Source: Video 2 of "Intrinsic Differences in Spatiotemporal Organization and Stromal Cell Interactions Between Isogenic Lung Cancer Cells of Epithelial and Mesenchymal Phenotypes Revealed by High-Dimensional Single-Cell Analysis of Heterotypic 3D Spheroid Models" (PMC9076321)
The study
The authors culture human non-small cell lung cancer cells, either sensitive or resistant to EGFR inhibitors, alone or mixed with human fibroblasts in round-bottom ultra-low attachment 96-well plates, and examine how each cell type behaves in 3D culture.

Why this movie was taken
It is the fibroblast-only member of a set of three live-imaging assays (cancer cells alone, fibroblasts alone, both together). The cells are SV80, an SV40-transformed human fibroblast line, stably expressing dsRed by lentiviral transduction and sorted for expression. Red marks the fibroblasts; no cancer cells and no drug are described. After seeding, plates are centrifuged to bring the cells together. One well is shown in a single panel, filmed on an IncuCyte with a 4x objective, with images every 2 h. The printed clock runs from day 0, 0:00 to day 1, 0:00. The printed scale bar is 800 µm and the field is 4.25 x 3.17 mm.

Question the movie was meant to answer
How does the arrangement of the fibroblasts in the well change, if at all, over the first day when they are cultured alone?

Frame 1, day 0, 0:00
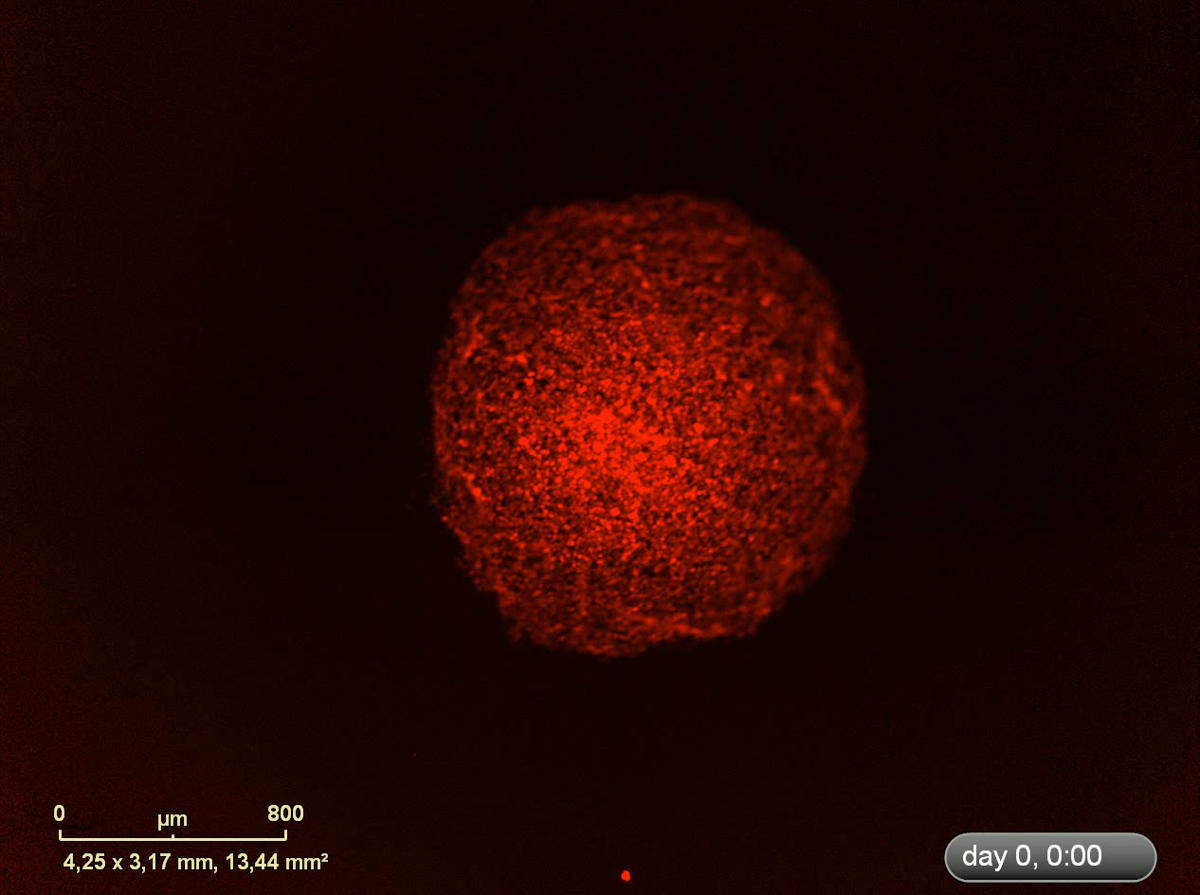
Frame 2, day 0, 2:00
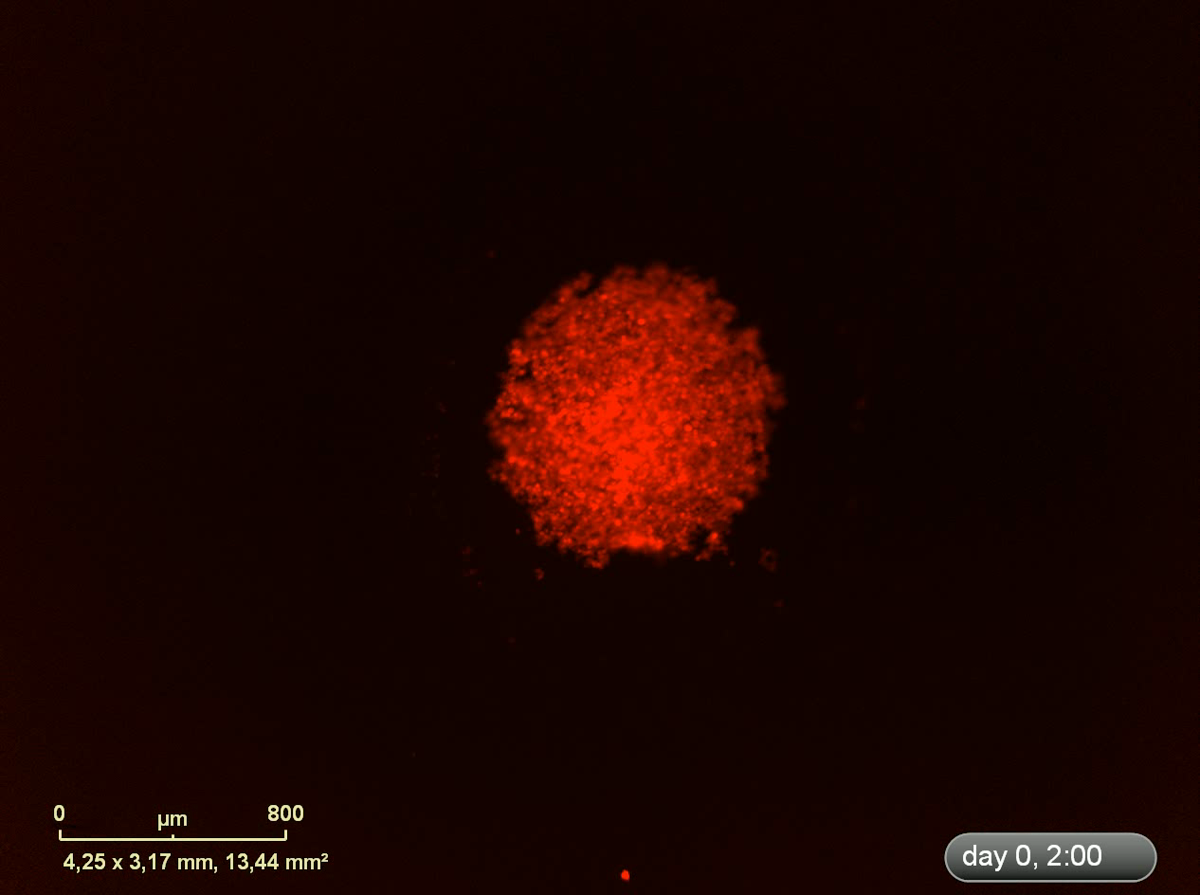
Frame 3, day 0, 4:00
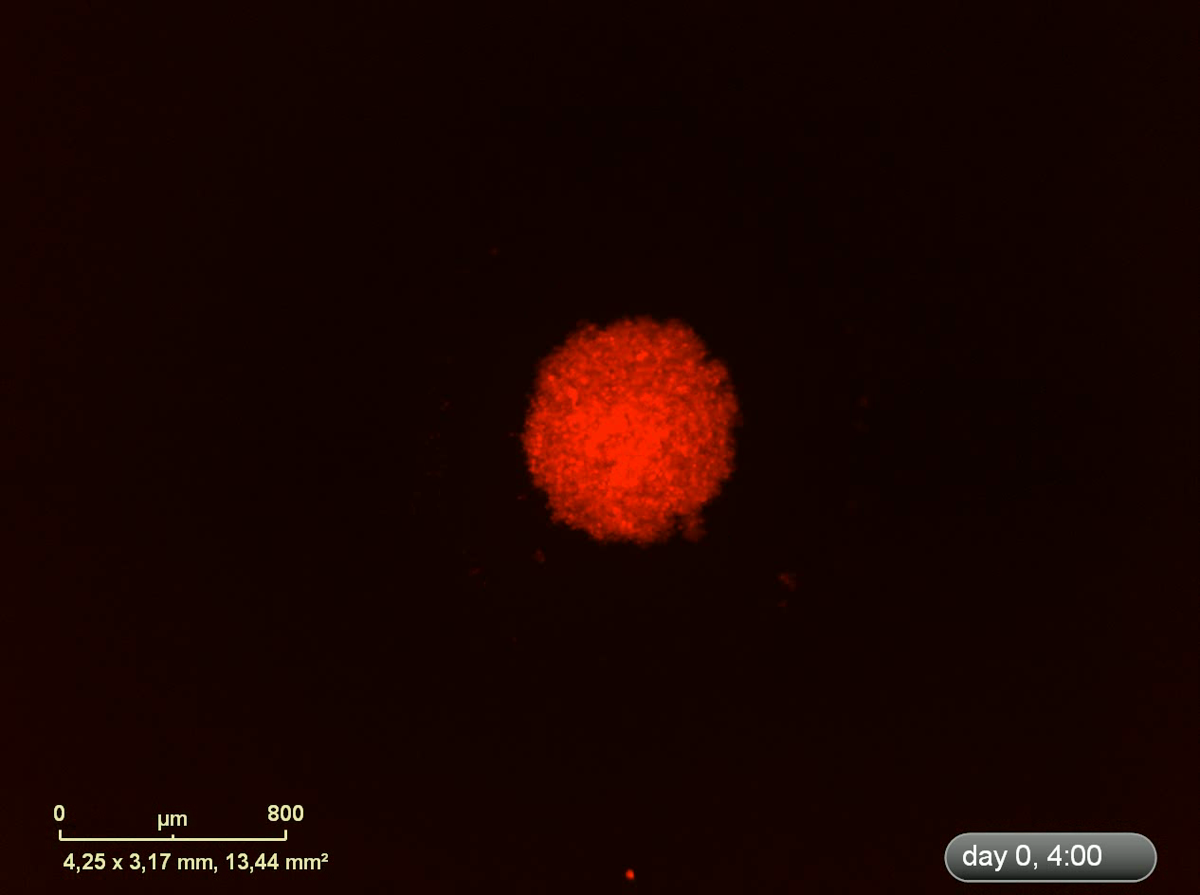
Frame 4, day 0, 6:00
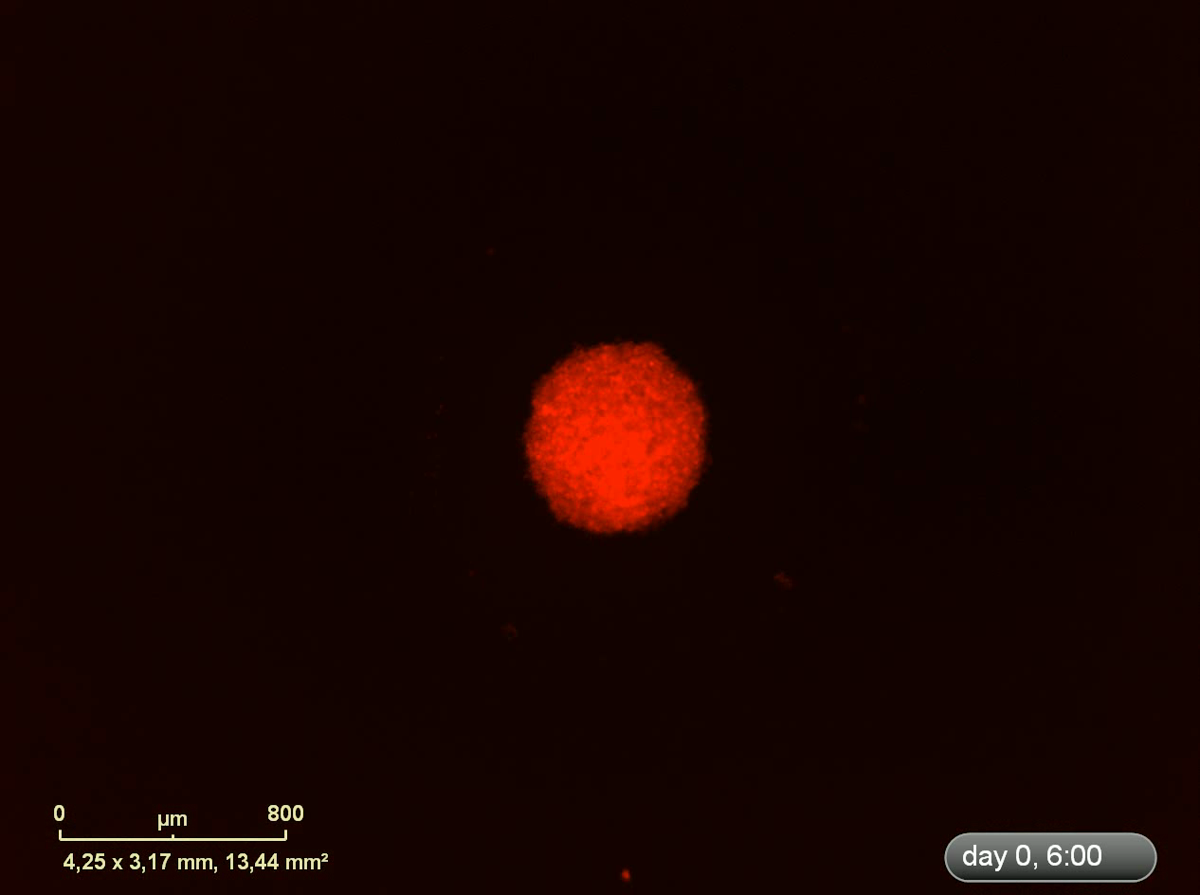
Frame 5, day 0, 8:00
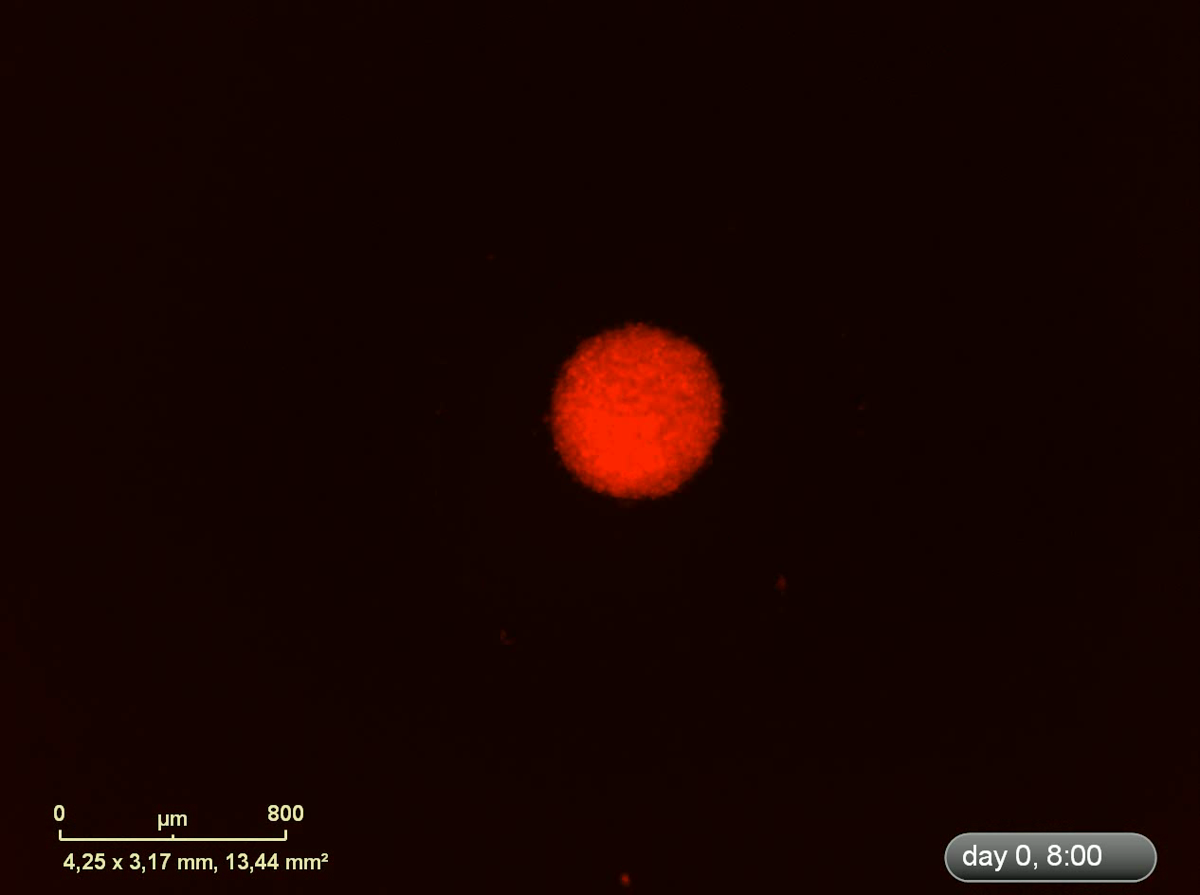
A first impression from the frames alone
Fibroblasts alone collapse from a loose bed into one compact body within about six hours, without cancer cells. Seen: the dsRed disc narrows from about 1.6 mm to just over 1 mm (2:00), under 0.8 mm (4:00) and about 0.66 mm (6:00), on the way to a smooth 0.56 mm spheroid, with almost no cells left outside. Established: fibroblasts can compact through cadherins, matrix-bound integrins and actomyosin. Inference: this population has enough intrinsic cohesion and contractility to build a spheroid by itself. It could therefore supply the compacting force in a mixed culture, drawing in or expelling less cohesive cancer cells. The notes' comparison with a GFP-only well that narrowed by only about a tenth in six hours supports a cell-type difference rather than an effect of the curved well.

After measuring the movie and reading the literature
Fibroblasts alone ball up within six hours
In one filmed well, human fibroblasts spun to the bottom of a non-stick dish drew in from a loose 1.6 mm disc to a compact ball within about six hours without cancer cells, which the source paper already describes, shows and plots.

What cannot be tested comes first: no inhibitor, adhesion block or inert-particle control exists in the material examined, so contraction as the cause is an inference, not a result.

The observation itself holds, in 1 of 1 fibroblast-only well. The red disc shrinks from 1603 µm at 0 h to 1030 at 2 h, 782 at 4 h and 668 at 6 h, and settles near 564 µm. A measure without thresholds agrees: the radius holding half the signal falls from 476 to 219 µm by 6 h. The outline becomes smooth, and fragments outside carry about 0.1% of the signal from 6 h. Saturation, small shifts and a repeated last frame do not explain this.

By colour, Video_3.wmv is the cancer-cell well and Video_1.wmv the mixture, so file names appear swapped against the legends. The ER3 cancer cells start from a matched bed (482 µm) but have not narrowed at 2 h and keep 81% of their area at 6 h, against 17% for fibroblasts. The curved well alone therefore does not explain the difference, though cell size and density were not controlled. In the one mixed well, the main body reaches 18% in both colours, so most cancer cells come in with the fibroblasts.

Several measurements limit the reading. A wider tail of green remains in the mixture (90% within 535 µm at 6 h, against 353 for red), so exclusion of a few cancer cells is possible. Replicate curves show the mixture lagging SV80 alone, and MRC-5 slower than SV80. Compaction is not special to fibroblasts: HCC827 cells alone compact quickly, and H1975 and ER30 alone are compact at 24 h. The claim is thus about this SV80 line compared with ER3, not fibroblasts against cancer cells.

The finding is in the source paper. Its Results report solid, well-bordered SV80 spheres as soon as six hours after seeding, citing this movie and Fig. 5A, and that fibroblasts let mesenchymal-like cancer cells form compact spheroids. Fig. 3C plots the SV80-only curve and Fig. 3D repeats it for MRC-5. The Discussion suggests fibronectin, integrin and collagen. The nearest outside paper opened, PMC7787963, shows mouse fibroblasts alone compacting in U-bottom low-attachment wells, with PKN2 and N-cadherin implicated.

Nothing of the observation is left as new; the mechanism is unresolved. Verdict: real, ordinary, already reported; low interest.

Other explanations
1. Passive sliding into the curved well (about 4% as main cause). For: round bottom, prior spin; no inert control. Against: ER3 from a matched bed does not narrow in 2 h; the line's size or density could differ.
2. Display, focus or bleaching (about 1%). Against: two kinds of threshold and a threshold-free radius agree.
3. Loss of peripheral cells (about 2%). Against: fragments carry about 0.1-0.3% of signal. For: summed red falls, so cell number is not proved constant.
4. Adhesion or matrix binding, not contraction, as the main driver. Not a rival to the observation; cannot be separated here. The authors favour fibronectin/alpha5beta1 and collagen.

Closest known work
PMC9076321 (source, opened): same movie, same claim, with replicates. Nothing of the observation is left as new.
PMC7787963 (passages read), nearest outside paper: immortalised mouse fibroblasts alone compact to a round spheroid in U-bottom low-attachment wells within 24 h, with area curves; PKN2 loss delays it, N-cadherin recovery implicated. Differs: mouse line and genetic perturbation. Left as new: only the human SV80 line and its faster time course, both already in the source.
PMC6308197 (passages read): gingiva- and periodontal ligament-derived cells in agarose moulds contract over 24 h; cites Dean and Morgan 2008 on Rho-kinase inhibition in human fibroblasts.
PMC2912296 (passages read): alpha5beta1-fibronectin and aggregate compaction and sorting in engineered lines over days.
PMC6023212 (passages read): imaging method for aggregation.
PMC3963897, PMC4116160 (not opened; abstract openings only): NSCLC/fibroblast spheroids.

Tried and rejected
Thresholding artefact: rejected by the threshold-free radius. Unequal starting beds as cause of the ER3 contrast: rejected, 476 against 482 µm. Summed intensity as proof of constant cell number: not usable. Fragment count at 0 h: background shading. Red channel of Video_3.wmv: weak (maximum 33), not used. Equal speed of mixture and SV80 alone as a finding: Fig. 3C disagrees. Bulk expulsion of cancer cells: not seen, though an outer green tail remains with small clusters.

